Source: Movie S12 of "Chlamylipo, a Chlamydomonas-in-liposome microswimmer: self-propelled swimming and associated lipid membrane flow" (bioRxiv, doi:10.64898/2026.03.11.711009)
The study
The authors enclose living cells of the green alga Chlamydomonas reinhardtii, which has two flagella, inside giant liposomes (they call these "chlamylipos") and study the liposome, its membrane and the fluids inside and outside it.

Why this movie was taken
To make any flow within the membrane visible. The liposome is made of DPhPC and DPPC with a little green fluorescent lipid (Atto 488-DOPE), and cholesterol is added to the outer solution so that the membrane separates into domains. Green is membrane fluorescence; dark spots on the green membrane are the phase-separated domains, used as flow markers. Red is chloroplast autofluorescence of the enclosed cell body. The flagella are not labelled. Single-panel colour epifluorescence, 40x objective, recorded at 300 fps and played at 1/20 speed; many frames in the file are duplicates. No clock or scale bar is visible in the frames checked. The strain is not stated for this movie. A smaller green object below the liposome is not identified in the paper.

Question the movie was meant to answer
Do the membrane domains change position while a live cell is inside the liposome, and if so, where and how?

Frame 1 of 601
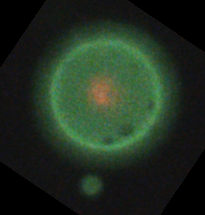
A living Chlamydomonas cell is enclosed in a giant liposome, so its two flagella can push only on the trapped fluid or on the membrane itself. In free cells, the flagella beat at roughly 50 times per second and pull the body forward. Inside this liposome, the same strokes should shear the enclosed fluid, and that fluid can drag on the bilayer. The bilayer is a two-dimensional liquid that resists stretching, so any local stream within it must be balanced by return flow elsewhere. Atto 488-DOPE probably favours the disordered, DPhPC-rich phase and is excluded from ordered domains of DPPC and cholesterol, which leaves those domains as unlabelled patches that can ride with the lipid around them. The experiment asks whether they move, and whether they do so as a circulating flow, as rotation of the whole liposome or by random diffusion.

At this moment the liposome is close to round, with no obvious bulge where a cell might be pushing. Chloroplast autofluorescence places the cell body near the middle in projection, and its diffuse edge suggests it lies out of focus. Three domains sit just inside the liposome's outline, all on one side. The unlabelled flagella cannot be seen, and one frame cannot show whether they are beating.

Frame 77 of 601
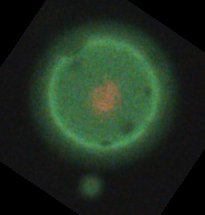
The membrane is now carrying its domains along, and it already changes direction twice. The three domains first turn anticlockwise together and drift inward across the visible face; they then turn back clockwise, and near the end turn anticlockwise again. A small domain that appears near the opposite rim joins the last anticlockwise turn along the margin. Such coordinated to-and-fro travel argues against diffusion alone. It fits lipid dragged by fluid that the flagella stir, but rocking of the whole liposome could look the same, and domains that come and go from view are hard to match one to one.

The chloroplast sharpens around a dim centre, narrows to an elongated body and finally opens a notch, so the cell is probably rolling and showing its cup-shaped plastid from new angles. The elongated view comes close to the second reversal. Beside the travelling domain, the membrane outline is now broken and one edge hooks inward, after a milder flattening there earlier that recovered. This could be a local dent, an undyed domain seen edge-on, or both.

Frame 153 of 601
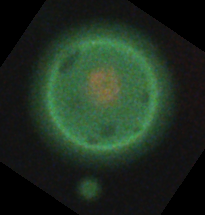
The membrane finishes its anticlockwise turn, swings back clockwise and then turns anticlockwise again, which fits a changing push from the cell better than steady one-way spin. The small domain beside the outline break first sweeps about 50° anticlockwise to a halt and then returns clockwise along the margin. Domains across the liposome turn clockwise with it while one drifts inward across the face, and later all turn anticlockwise. Diffusion would not reverse them together, but the whole liposome could be rocking.

The outline break closes, reopens and closes again. As it closes the second time, a large elongated undyed patch appears just inside the rim there. This favours the break having been mainly a large domain seen edge-on, now rolled onto the visible face, though a brief dent is still possible.

The cell keeps rolling: its plastid loses the notch, narrows, shows a notch on another side, then looks broad and dim. The body also sways toward the patch side and comes back. The narrow view again falls near a clockwise-to-anticlockwise reversal, so the rolling cell is probably redirecting the flow its unseen flagella drive.

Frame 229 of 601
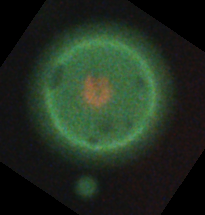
The membrane is rocking back and forth. The large undyed domain moves anticlockwise along the margin, swings clockwise, slows to a near halt, then returns anticlockwise. Most domains across the liposome keep the same sense, and the pattern ends close to an earlier arrangement. Such coherent return suits driven motion, but shared rotation with little change in spacing cannot separate membrane flow from rocking of the whole liposome.

The outline breaks when the large domain reaches the rim and closes as it rolls onto the face, strengthening the edge-on explanation over a dent. The domain's broader look there is probably less foreshortening, not growth.

The plastid sharpens and its notch, first on the flank toward the large domain, reappears at one end of the body while the membrane heads anticlockwise. Throughout, the body jerks forward and back along nearly the same axis, about 14 times. In Chlamydomonas the plastid cup opens toward the flagellar end, so the cell has probably rolled about its long axis rather than turned to a new heading. That roll would swing the plane of the flagella while leaving the swimming axis in place.

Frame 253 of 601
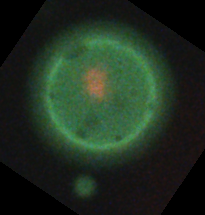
The membrane has reversed again. After a brief pause, all the trackable domains sweep clockwise, but the large domain turns roughly twice as far (about 35°) as those near the opposite margin. Unequal travel fits shear within the fluid bilayer better than rigid in-plane rotation, though tilting of the whole liposome could distort these projected angles. The outline gap travels with the large domain, further supporting an undyed patch seen edge-on.

Meanwhile the cell body jerks back and forth along the axis its plastid notch marked, retreating from the notch side four times and recovering each time. In free cells, the breaststroke pulls the body forward and the recovery stroke lets it slip back, so these jerks are probably individual beats of the unseen flagella. The domains keep advancing through all four, as if successive strokes sum to net drag. The plastid narrows and loses its notch without swinging round with the membrane, so the cell has probably rolled about its long axis.

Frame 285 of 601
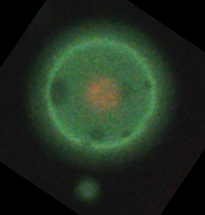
The membrane finishes its clockwise sweep and then swings back. At first the large domain slides inward off the rim, closing the outline gap, while the domains across the liposome move outward to the far margin and a small side domain creeps clockwise. The visible lipid is therefore streaming or rolling over the face as well as around the rim. The large domain then reverses and turns nearly 60° anticlockwise, in uneven steps that are largest late in the interval, and it is still moving at the end.

The domains opposite and behind the cell turn the same way over the same time, but only by about 15–20°. A rigid in-plane turn would give all of them the same angle, so this step favours shear in the bilayer, with the strongest stream on the large domain's side. Tilting of the whole liposome could still distort the projected angles.

The cell keeps jerking along much the same axis, between five and six times, consistent with continued beating of its unseen flagella. Its narrow plastid broadens around a dimmer centre as the membrane reverses, so the body has probably rolled again. That timing fits redirected flagellar flow but does not prove it.

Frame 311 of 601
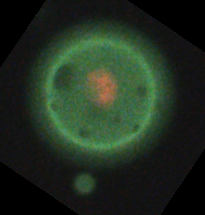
The membrane turns back clockwise after one brief further anticlockwise creep. It hesitates, then the large domain swings about 25° around the margin, most of it late in the interval. Domains on the lower and far sides shift the same way but through roughly half that angle, as in the earlier sweep. This again favours shear, though tilt can distort the angles.

Lipid also moves across the face: an outline gap closes as a domain slides inward there, and neighbouring domains move toward the middle. The large domain leaves the rim and looks rounder, probably from less foreshortening.

The cell body keeps jerking to and fro. Its plastid sharpens into a crescent, thick on the side away from the large domain, so the cell has probably rolled again as the membrane sped up. The small object outside drifts in the same clockwise sense and toward the liposome during this swing, perhaps carried by outer fluid that the membrane drags.

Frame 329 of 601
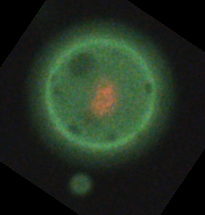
The membrane continues its clockwise sweep, but the domains do not all keep that direction. The large domain swings about 35° around and inward, while small domains on its side and below turn roughly half as far. Lower-side lipid also moves outward, carrying one domain out of sight at the margin and another nearly to it. After a brief pause, the domain at the margin opposite the large one creeps back anticlockwise while the large domain moves on more slowly. These opposing paths rule out rigid rotation in the image plane and fit shear with local return flow. Tilting of the whole liposome remains possible if the domains lie on opposite faces.

The cell keeps jerking, consistent with continued flagellar beating, and its plastid's long axis now turns clockwise too. The jerk axis appears to shift the same way, so the turning cell is probably redirecting its strokes. The outer object drifts clockwise, then stalls around the membrane's pause, weakly supporting drag through the outer fluid.

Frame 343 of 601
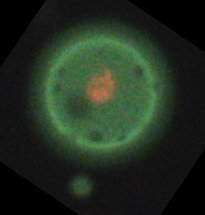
The membrane reverses again, and this time lipid streams across the face past its own neighbours. After a near halt, the large domain sweeps about 85° anticlockwise, most of it in a mid-interval burst. It passes between the cell and two small domains at the near margin, which hardly shift or creep the opposite way. The domain at the opposite margin turns only about 25° anticlockwise. A lower patch moves outward, and its neighbour fades at the margin, where a slight outline gap later appears. Rigid in-plane rotation cannot produce this. Rolling could move opposite faces oppositely, but the unequal travel suggests some shear.

The cell advances early, then keeps jerking. Its plastid now shows a bright base and an arm beside a notch, suggesting a cup opening forward. The large domain streams toward the base, as expected if the unseen flagella sweep fluid backward along the flank. The outer object barely moves, giving drag through the outer fluid little new support.

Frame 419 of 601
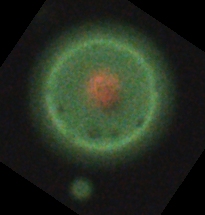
The membrane completes another full rocking cycle, and the large domain is carried right over the face. Margin domains first finish their anticlockwise turn, then move clockwise by about 40°, and late in the interval turn anticlockwise again. The large domain shares the first reversal but travels much farther. It moves up the cell's flank, around the former notch end, across the body and out behind it, where it slows to a creep. Shared sense with very unequal travel fits a membrane stream that is strongest close to the cell, although tumbling of the liposome could contribute. The large domain's blur suggests it lies near a pole of the liposome, out of focus. Where it overlaps the cell, less membrane fluorescence covers the chloroplast, so that deeper patch is not a plastid change.

The plastid loses its notch, narrows, then broadens and blurs. Its narrow view again comes as the margin turns from clockwise to anticlockwise, so the rolling cell is probably redirecting its unseen strokes. The domain's travel toward the notch end weakens my earlier picture of steady backward streaming along the flank. The outer object drifts slightly clockwise and back again with the margin domains, which gives drag through the outer fluid some support.

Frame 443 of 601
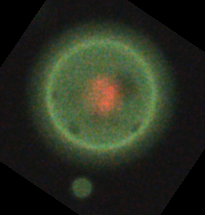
The membrane reverses again, and lipid now crosses the visible face in one shared direction. The large domain turns back from below the cell, passes across the cell body and emerges beside the opposite flank, heading outward. Two lower patches move inward behind it and fade, while new domains appear at the lower and side margins, as if fresh lipid were being drawn over the edge. The small domain at the remaining margin hardly moves. Shared travel with one near-still point fits streaming around a local centre, but over this interval it equally fits the whole liposome rolling about an axis through that point.

The cell advances and slides back about four times, as expected from successive power and recovery strokes of the unseen flagella. The membrane keeps its direction through all of them, so single recovery strokes do not undo the drag. The plastid's clearer edge late on probably means that the cell has rolled or changed depth. The outer object stays almost still.

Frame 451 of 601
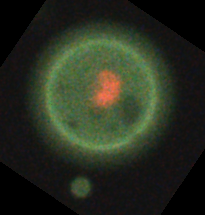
The membrane swaps its shared drift across the face for a clockwise turn, and again the lipid moves unequally. The large domain stops heading outward, stalls beside the cell's flank, then slides rearward along it relative to the cell's jerks, turning about 45° with the fastest step midway. On the far side, the margin domain creeps perhaps 15° clockwise and inward as it fades. The lower domain on that side barely turns, and the one ahead of the large domain slips out to the margin and disappears. A rigid in-plane turn would move all of them through the same angle, so this fits shear or a vortex centred off to one side, though turning of the whole liposome about a tilted axis is still possible.

The cell advances, slips back, then advances again, consistent with continued flagellar beating. The large domain's fast step comes as the cell slips back, but it keeps going during the next advance, so the drag again outlasts single strokes. The plastid sharpens into a crescent notched on the flank away from that domain, so the cell has probably rolled, redirecting its unseen strokes.

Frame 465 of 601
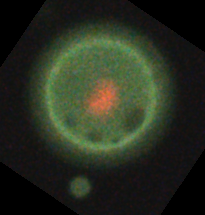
The membrane now carries lipid outward on the side behind the cell and then pauses. The large domain slides out toward the margin and turns a little over 10° clockwise during the first slip and the advance that follows, then stays put while the cell slips, advances and slips again. One of two domains newly visible at the rear margin also moves outward. The stream therefore slackens while the cell keeps jerking, so the beating itself has not stopped; probably its direction relative to this patch of membrane is changing.

The far-side lower domain shifts little, while a faint one ahead of it disappears. Unequal travel again suits shear, but a tilted roll of the liposome could also bring domains to the rear margin. Late on, the large domain creeps slightly anticlockwise, perhaps starting another reversal.

The plastid is sharper in some advances and blurred in slips, so the cell probably jerks partly in depth. It stays elongated, and its notch deepens and then fades as the body turns or rolls.

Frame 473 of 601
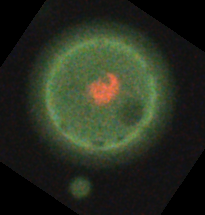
The membrane is now clearly turning back anticlockwise, as the last creep hinted. The large domain and the two behind the cell each turn roughly 5° about the liposome's centre, but their other movements differ. The large domain slides inward and blurs, while the middle rear domain moves outward and the far-side one slips to the margin and nearly vanishes. Equal turning alone would fit rocking, and opposite inward and outward shifts could come from rolling, so this interval cannot separate membrane flow from movement of the whole liposome.

The cell makes two forward jerks with a slip between them, probably successive beats of its unseen flagella. Its plastid sharpens early, and then a deep notch opens at the leading end beside a curved arm, so the cell is probably also coming into focus and rolling. The large domain moves gradually across both beats rather than in one step, so the reversal builds up over strokes.

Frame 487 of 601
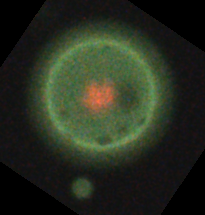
The membrane keeps turning anticlockwise and now does so in a sustained way. The large domain turns about 25° and moves inward toward the cell's flank, slowly at first and faster later, while the two rear domains turn only about 10°. The unequal turning again favours shear. Domains also appear or move inward at the leading, rear and side margins, so lipid seems to converge on the face from several directions. One rigid roll could do this only if those domains lie on opposite faces, which cannot be checked here.

The cell slips back and advances between two and three times, consistent with continued flagellar beating, and the large domain advances throughout. Its larger steps vary from beat to beat, but no slip carries it backward. During one advance the plastid shows two even arms around a forward notch, so the cell has probably rolled and swung anticlockwise with the membrane, before blurring as it slips. The outer object drifts slightly in the same sense, supporting drag through the outer fluid.

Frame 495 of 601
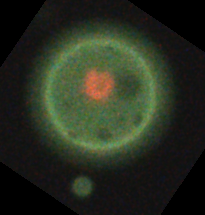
The membrane keeps carrying lipid forward, but its motion is now more a drift across the face than a turn around the margin. The large domain moves ahead along the cell's flank, turning about 20° anticlockwise. The domain directly behind the cell moves inward from the rear margin with almost no turning, and a small neighbour moves forward as it fades. The rear-side margin domain nearest the large one barely shifts, and a small domain at the front margin creeps slightly clockwise, against the large one. A local stream with slower or opposing lipid at its edges fits this well, though rolling also fits if the front domain lies on the opposite face.

The cell advances, slips back, then advances further. The large domain moves forward throughout, again suggesting that drag is summed over beats of the unseen flagella. The plastid's deep forward notch shrinks and gives way to a rounded outline with a dimmer centre, so the cell has probably tilted or rolled, re-aiming its strokes.

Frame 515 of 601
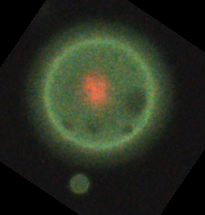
The membrane reverses to clockwise, but its domains do not reverse together. After a brief pause, the small front, rear-side and rear domains travel clockwise, while the large domain creeps only slightly beside the cell's flank. The front domain closes on it, turning roughly 20° before fading. Only later does the large domain jump, completing about 25° clockwise and moving outward. Unequal starts and changing spacing fit shear in the fluid bilayer better than in-plane rocking, though tilting could still alter the projected distances. The two rear domains also drift inward.

The cell advances and slips back between three and four times. The large domain's rearward jump comes with one of the later advances, which suggests that a power stroke of the unseen flagella drives it, but the earlier advances leave the domain almost in place. The stroke alone therefore does not set the flow; the cell's orientation probably matters too. The plastid narrows as the jump occurs, so the cell has probably rolled. The outer object drifts clockwise and toward the liposome, modestly supporting drag through the outer fluid.

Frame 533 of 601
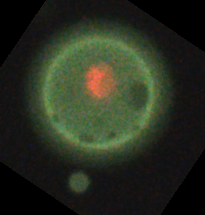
The membrane splits its motion again: lipid behind the cell keeps moving clockwise while the large domain beside it turns back. The large domain first turns about 8° further clockwise, then reverses by roughly 10° anticlockwise, staying close to the margin. Meanwhile the far-side rear domain continues about 15° clockwise, and the middle one turns only about 5°, mostly sliding outward. In-plane rocking cannot do this. Shear with counterflow can, as can tilted rolling if the domains lie on opposite faces. The third rear domain fades at the margin before a spot appears further clockwise, so it may have jumped or been replaced.

The cell advances and slips back about three times and ends on another advance, consistent with continued flagellar beating. The large domain takes its clockwise step with the first advance, then creeps anticlockwise through the later beats, so the same stroke cycle can accompany either direction of membrane flow. The plastid broadens into a crescent, dim on the flank facing that domain; the cell has probably rolled, perhaps re-aiming its unseen strokes.

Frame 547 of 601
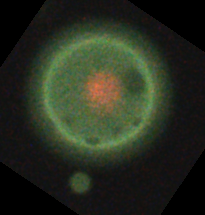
The membrane pulls back into step, with every trackable domain now turning anticlockwise. After a brief pause, the large domain turns about 25° and shifts slightly inward beside the cell's flank, while the three rear domains turn only about 7–10°. Of these, the middle one fades as it moves inward, the far-side one also moves inward, and the third stays near the margin. A small domain becomes clearer at the margin between the large one and the rear group. The split into opposite directions was therefore brief. Unequal turning again suits shear, strongest near the cell, but a tilted roll of the liposome could also contribute.

The cell slips back and advances between two and three times, consistent with continued beating of its unseen flagella. The large domain moves forward through all these phases, so recovery strokes do not pull it back. During one advance the plastid sharpens into a nearly closed ring around a dim centre, so the cell has probably rolled or tilted. The outer object drifts slightly anticlockwise with the membrane, supporting outer drag.

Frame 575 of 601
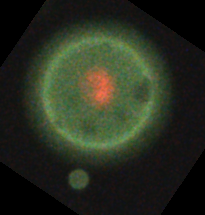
The membrane slows its anticlockwise turn and reverses again, while lipid behind the cell streams inward. The large domain swings about 20° anticlockwise, nearly halts, then returns roughly 35° clockwise. It moves outward as it returns, in several steps spread over the second half of the interval, until it reaches the margin and the outline gap starts to reopen beside it. Meanwhile the middle rear domain and the one nearer the large domain drift inward and fade, turning only slightly clockwise. Outward travel beside the cell with inward travel behind it fits local circulation and return flow. Tilted rolling remains possible if these domains lie on opposite faces.

The cell advances and slips back about five times, consistent with continued flagellar beating, so several beats pass while the large domain stands almost still at its turning point. Beating alone does not set the membrane's direction. The plastid changes from two arms around a forward notch to a crescent along the flank facing that domain, so the cell has probably rolled and re-aimed its unseen strokes. The outer object also turns from anticlockwise to clockwise, supporting outer drag, though it turns slightly before the large domain does.

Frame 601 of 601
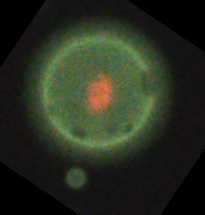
The membrane ends by splitting its motion again. The large domain slides outward onto the rim, widening the outline gap, finishes its clockwise turn with another 10°, then turns about 15° anticlockwise. The far-side rear domain meanwhile keeps turning clockwise, by over 10°, and moves outward, before slowing. The nearer rear domain moves outward with little turning, and a faint third emerges between them, so the earlier inward stream behind the cell has reversed. Unequal and opposing paths again suit shear with counterflow.

The cell slips back and advances between four and five times, consistent with continued flagellar beating. The plastid passes from crescent to narrow oval, so the cell has probably rolled. The outer object drifts slowly clockwise, with the rear domains rather than with the late large domain.

Over the movie, the membrane rocks regularly: it reverses from clockwise to anticlockwise about nine times, roughly every 66 frames, while the cell rolls once per two such cycles. At each of these reversals the plastid looks most elongated. The rolling cell therefore probably swings its plane of beating, and the fluid drag from its flagella reverses at any one patch of membrane twice per turn. Changing spacings between domains show that the bilayer flows, although without depth information some rocking of the whole liposome may be mixed in.

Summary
The living Chlamydomonas cell probably stirs the fluid around it with its unseen flagella. That fluid drags on the bilayer, a two-dimensional liquid whose undyed domains move with the lipid. There is no clock, so times are given as frame numbers.

The membrane rocks regularly. Averaged over the rim domains, it turns from clockwise to anticlockwise near frames 53, 133, 193, 265, 327, 397, 463, 523 and 595, and back about halfway between, a period of about 66 frames. Domains share the sense of turning most of the time but not the angle: the large domain often sweeps at least twice as far as the others, as in 229–253, 253–285 and 329–343. In 343–419 it is carried over the face past the front of the cell, then back across the body. Brief opposing motion appears around reversals (311–329, 515–533, 575–601).

Throughout, the cell jerks forward and back about every 5.6 frames. Its body sways sideways with a period of about 133 frames, and its plastid alternates between elongated and round views twice in that time, as expected if the cell rolls about its long axis. The liposome stays nearly round, without outline movement at the beat rate, so the drive here is not through visible bulging.

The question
The movie shows that domains change position while the live cell is inside. They move around the rim (1–77, 153–253) and across the face beside or over the cell (329–343, 343–419, 419–495), in coordinated sweeps that reverse regularly, which diffusion would not produce.

Unequal or opposite paths rule out rigid rotation in the image plane. Rolling of the whole liposome about any axis also fits poorly: even with each domain allowed on either face, it leaves about a quarter of the squared displacement unexplained. Simulated rigid motion with added tracking error leaves about 3%, and randomised directions leave about 35%. Flow within the membrane, with shear and return flow, is therefore the better explanation. Some rocking may be mixed in, because many domains fade and some may have been mismatched.

This movie has no cell-free control. The authors' text says that such motion was not observed in liposomes without cells, which supports the cell as the driver.

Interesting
1. The membrane completes two rocking cycles per roll of the cell. It turns from clockwise to anticlockwise each time the plastid looks most elongated. A two-flagella flow pattern repeats after half a turn, so rolling could sweep it past each patch of membrane twice per turn. Confidence is moderate to high for the timing and moderate for the cause. Imaging flagella and domains together, with non-motile cells as control, would test it.

2. There are about 24 beats per roll. If each file frame is 1/300 s, the beat is about 53 Hz and the roll about 2.3 Hz. Free cells show 44–61 Hz (PMC10972011) and roll at 1–2 Hz (PMC7617974), so confinement may slow neither. Confidence is moderate, because the time base is inferred; if each distinct image (every second file frame) is 1/300 s, both rates double.

3. Membrane flow is pulsed. Averaged over the movie, domains move fastest as the cell starts to advance and slowest just after its most forward point, about four-fold apart, yet on average they do not run backward during slips. Power strokes probably do most of the dragging. Confidence is moderate, since there are fewer than three images per beat. Higher-speed imaging would settle it.

4. The small outer object swings with the same 66-frame period and sense as the membrane, by only a few percent of the liposome's radius. The membrane probably passes motion to the outer fluid. Confidence is moderate, as there is only one object. Tracer beads outside liposomes with live and immobilised cells would test this.

